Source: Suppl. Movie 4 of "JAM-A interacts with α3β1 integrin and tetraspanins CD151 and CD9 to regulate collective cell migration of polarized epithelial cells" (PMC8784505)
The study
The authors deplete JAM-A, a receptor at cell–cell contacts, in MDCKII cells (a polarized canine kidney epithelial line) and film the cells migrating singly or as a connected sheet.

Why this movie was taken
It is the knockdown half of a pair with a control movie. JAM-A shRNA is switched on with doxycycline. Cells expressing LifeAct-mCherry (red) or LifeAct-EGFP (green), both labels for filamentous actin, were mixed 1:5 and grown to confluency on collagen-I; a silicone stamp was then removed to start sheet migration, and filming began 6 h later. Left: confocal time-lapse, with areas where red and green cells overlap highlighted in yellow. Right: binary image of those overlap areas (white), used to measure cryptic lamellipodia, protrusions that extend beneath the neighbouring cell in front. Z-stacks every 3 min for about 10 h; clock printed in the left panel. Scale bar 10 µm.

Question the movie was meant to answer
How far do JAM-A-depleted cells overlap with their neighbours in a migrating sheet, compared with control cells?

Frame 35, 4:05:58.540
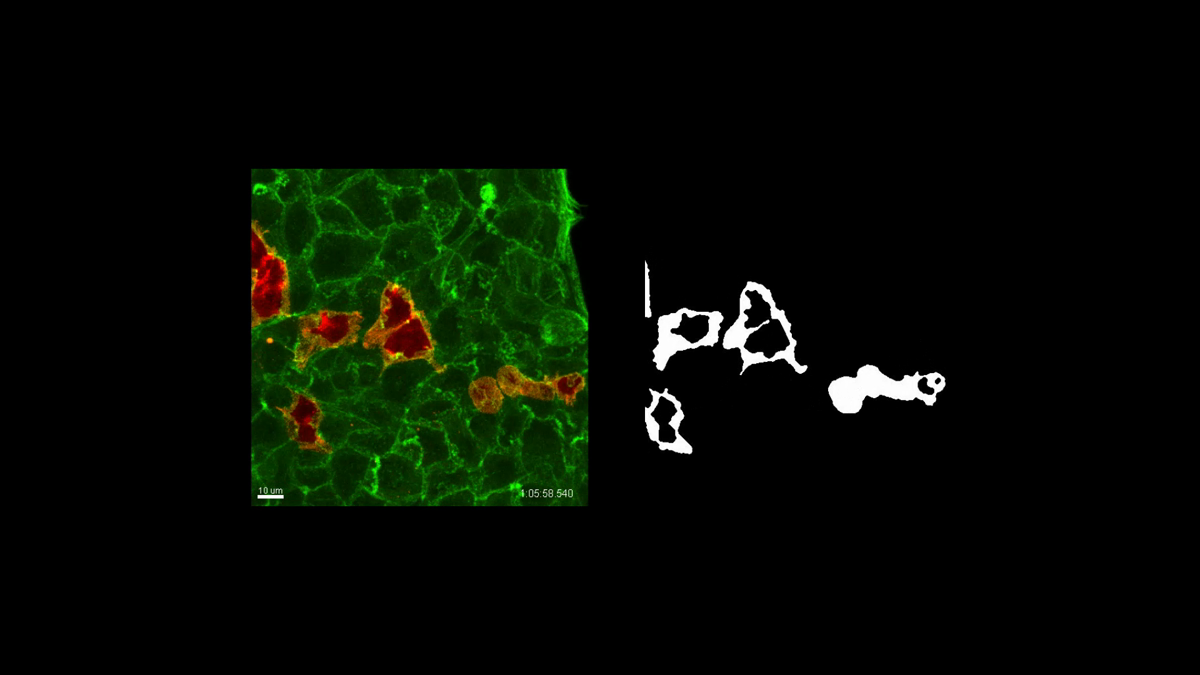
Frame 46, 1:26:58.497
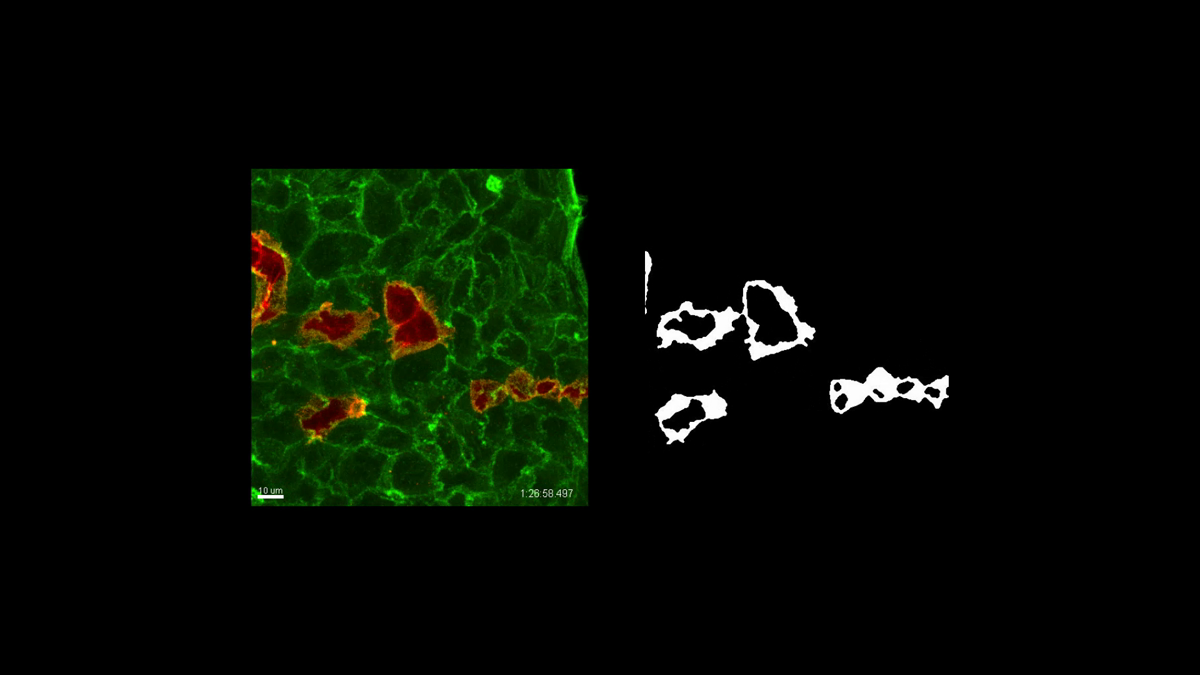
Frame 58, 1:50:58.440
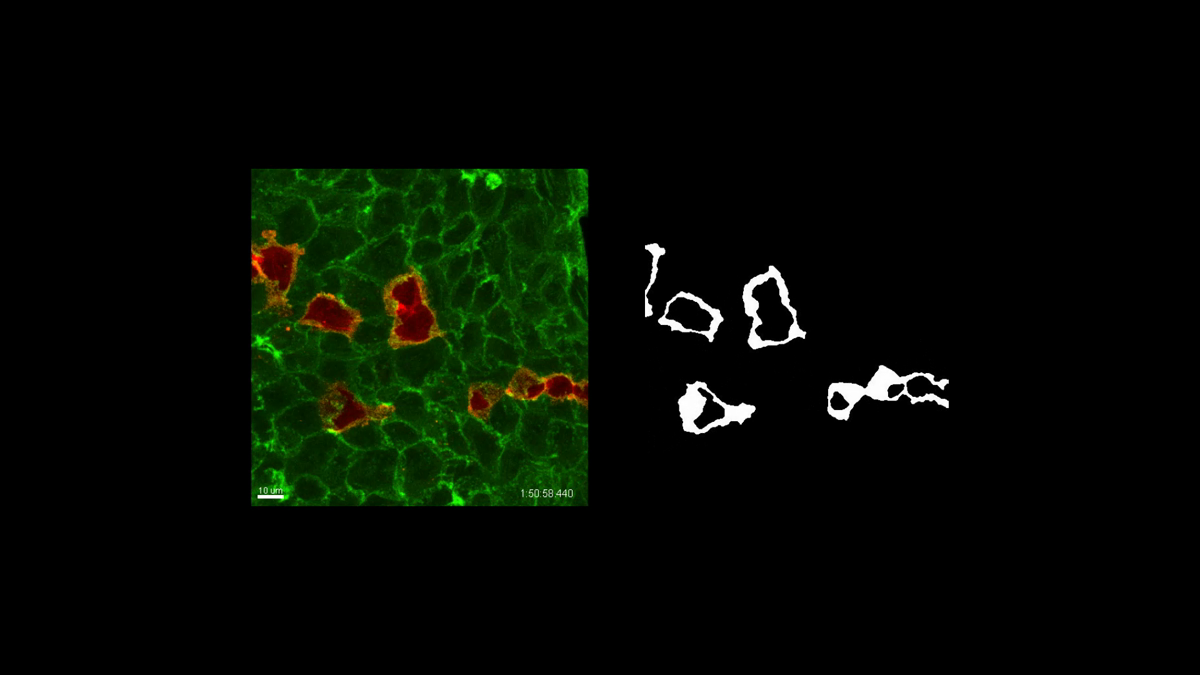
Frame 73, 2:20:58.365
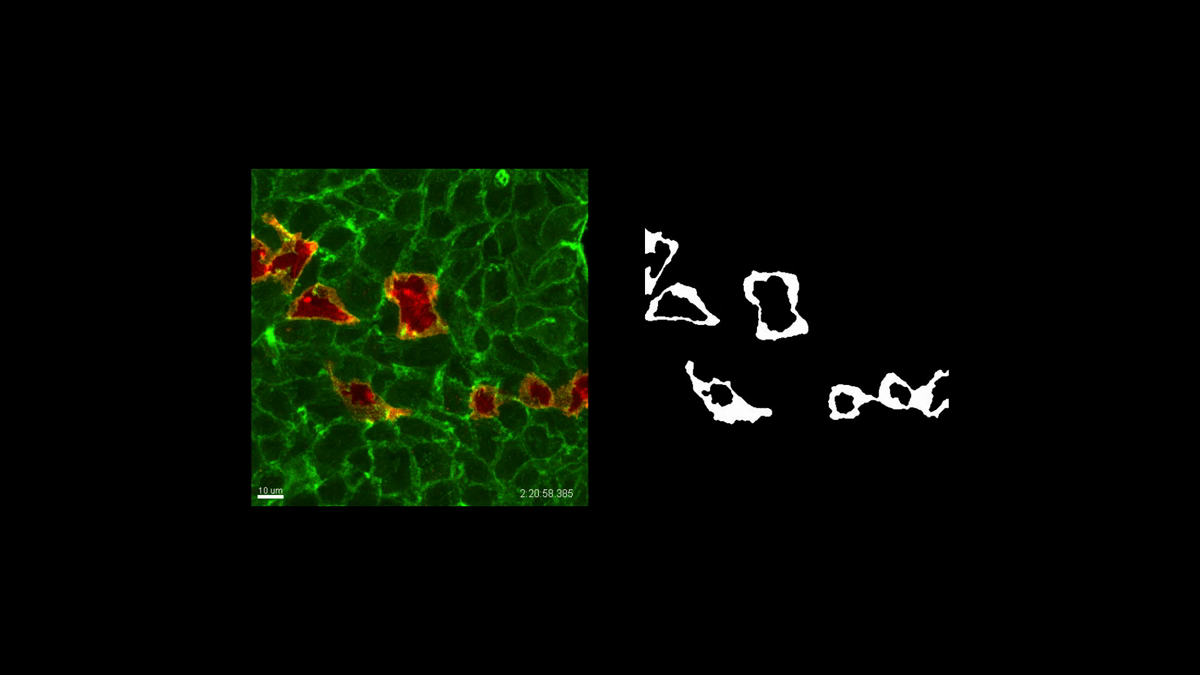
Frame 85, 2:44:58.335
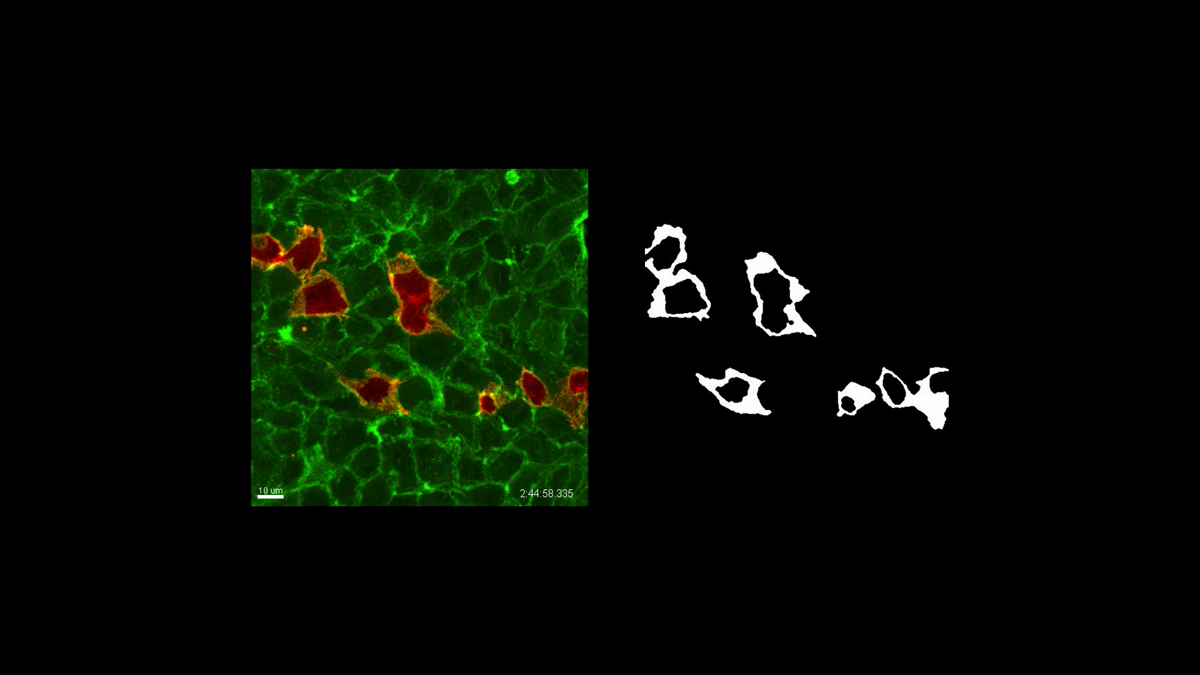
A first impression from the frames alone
Sisters regain a core at different times, which could reflect a tilted division in JAM-A-depleted cells. Seen: one sister repeatedly recovers its core earlier. After 6:54 one regains it from about 7:00, the other only by about 7:39. After 8:15 one enlarges from 8:36 and the other widens by about 9:09-9:15. By 9:57 the cell behind the central pair has one daughter with a core and one still masked. The sisters do look side by side in projection. Established: JAM-A has been linked to planar spindle orientation in MDCK cells. Inference: a tilted spindle could leave one daughter higher with less basal contact, so it stays over neighbours until it reinserts. This would connect the knockdown to overlap by a route other than cryptic lamellipodia. Chance differences in neighbours or respreading are equally possible.

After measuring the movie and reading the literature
Sister cells uncover at different times, also without knockdown
In 4 of 4 fully followed divisions of JAM-A-depleted cells in this movie one daughter lost its overlap with neighbours 18-38 minutes before the other, but at least 1 of 2 control divisions did the same with a 60-minute gap, so nothing here ties the delay to JAM-A or to a tilted division.

The tilt idea needs the height of each daughter in z, and the published movies are projections, so the cause could not be tested. What can be tested is whether the timing difference is real and whether it depends on JAM-A.

When an epithelial cell divides in a sheet it rounds up and neighbours cover it; in this movie a covered red cell turns orange, and settling is seen as a green-free red core returning. In 4 of 4 fully followed divisions of the main movie the second sister lagged by 18-38 min. A fifth ended with one daughter cored and its sister masked; a sixth was followed for too short a time. One lag, in the second follower, is partly a labelling effect, because its first daughter touches another red cell. In the other knockdown movie the one scored division was synchronous, so the count is 4 of 5.

Control Suppl. Movie 5 has JAM-A and two fully followed divisions. Pair 1 recovered at 20 and 80 min, the longest lag of all seven, although its first daughter lost its core again later. Pair 2 gave 0 and 34 min at the standard cut but no lag at stricter ones, so it is weak evidence. One robust control pair is enough to show that the asymmetry does not need JAM-A loss, which meets the first reader's own refutation criterion; it is not enough to show equal lags (P=0.38).

Other measurements are mixed. Daughters closer together in projection did not lag more; the trend was opposite to the tilt prediction but not significant (P=0.07) and the proxy is crude. Sister lags were slightly longer than random pairs in every setting (P 0.14-0.32), which leans away from simple independence and may mean one sister delays the other.

The source paper does not discuss division in the passages searched, and Fig. 3A shows unchanged mean overlap. A mean over 10 h could still dilute a mitotic contribution, so this does not rule tilt out. PMC4560831 links JAM-A to spindle orientation in cysts, suggests solid supports limit rotation, and describes neighbours covering mitotic MDCK cells. Unequal reinsertion of sisters is known in gut organoids (PMC5702049).

My reading is ordinary post-mitotic re-entry with uneven sister timing, in the seven divisions counted. Uneven timing is seen; neighbours, attachment, height or competition between sisters as its cause are all untested.

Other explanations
1) Tilted spindle caused by JAM-A loss, about 0.05. For: JAM-A depletion misorients spindles in MDCK cysts (PMC4560831, opened). Against: control pair 1 has the longest lag; 1 knockdown pair of 5 had none. Tilt predicts that closely projected daughters lag most; separation (9.7-13.6 µm) instead tended to rise with lag (Spearman 0.71, P=0.07, n=7; 0.80, P=0.10 in 5 knockdown pairs). Not significant, and a weak proxy (seeded by hand, cell size uncontrolled). PMC4560831 suggests solid, non-permeable supports limit spindle rotation; these cells were on glass-bottom slides.
2) Two-colour scoring artefact as the whole account, about 0.1. It contributes in the second follower and perhaps in control pair 2, whose first core runs into its sister's side. It does not readily explain the cell behind the central pair, where a masked and a cored sister lie among green cells.
3) Within the best reading, and not separable here: (a) local neighbours and respreading; (b) height differences between sisters in any MDCK cell; (c) unequal inheritance of substrate attachment, as described in gut organoids (PMC5702049); (d) one sister taking space and delaying the other. None was tested.

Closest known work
Nearest: PMC5702049 (opened, passages): mitotic sisters in gut organoids reinsert apart or together, an asymmetric basal process gives the two sisters different behaviour, spindle angle is not a reliable predictor. Different tissue; the passages read do not time uncovering.
PMC4560831 (opened, passages): JAM-A and spindle orientation in MDCK cysts; mitotic cells overlapped by neighbours above and below. No sister timing found.
PMC4696517 (opened, passages): MDCK cells escape confinement to divide and both daughters return. No sister lag found.
PMC12324399 (opened, passages; preprint): basal loss and reinsertion of daughters in organoids; no sister lag found.
PMC4949487, PMC7614879: listed, not opened.
Left as new: only the timing itself, lags of about 20-60 min in overlap loss in most of 7 MDCK divisions. Searches were limited to 6 queries.

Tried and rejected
Core-fraction thresholds failed to give an onset in several daughters and were replaced by largest-patch area at several limits; both are reported because they disagree for control pair 2. Not scored: control division at the right edge of Suppl. Movie 5, frames 126-164 (both daughters masked, lower core from about 154, upper one entangled with red cells); crowded divisions at lower left of Suppl. Movie 6, frames 266-296. Shapes in Suppl. Movie 5 frames 92-138 and Suppl. Movie 7 were not clear divisions. Knockdown-control lag test uninformative (P=0.38).

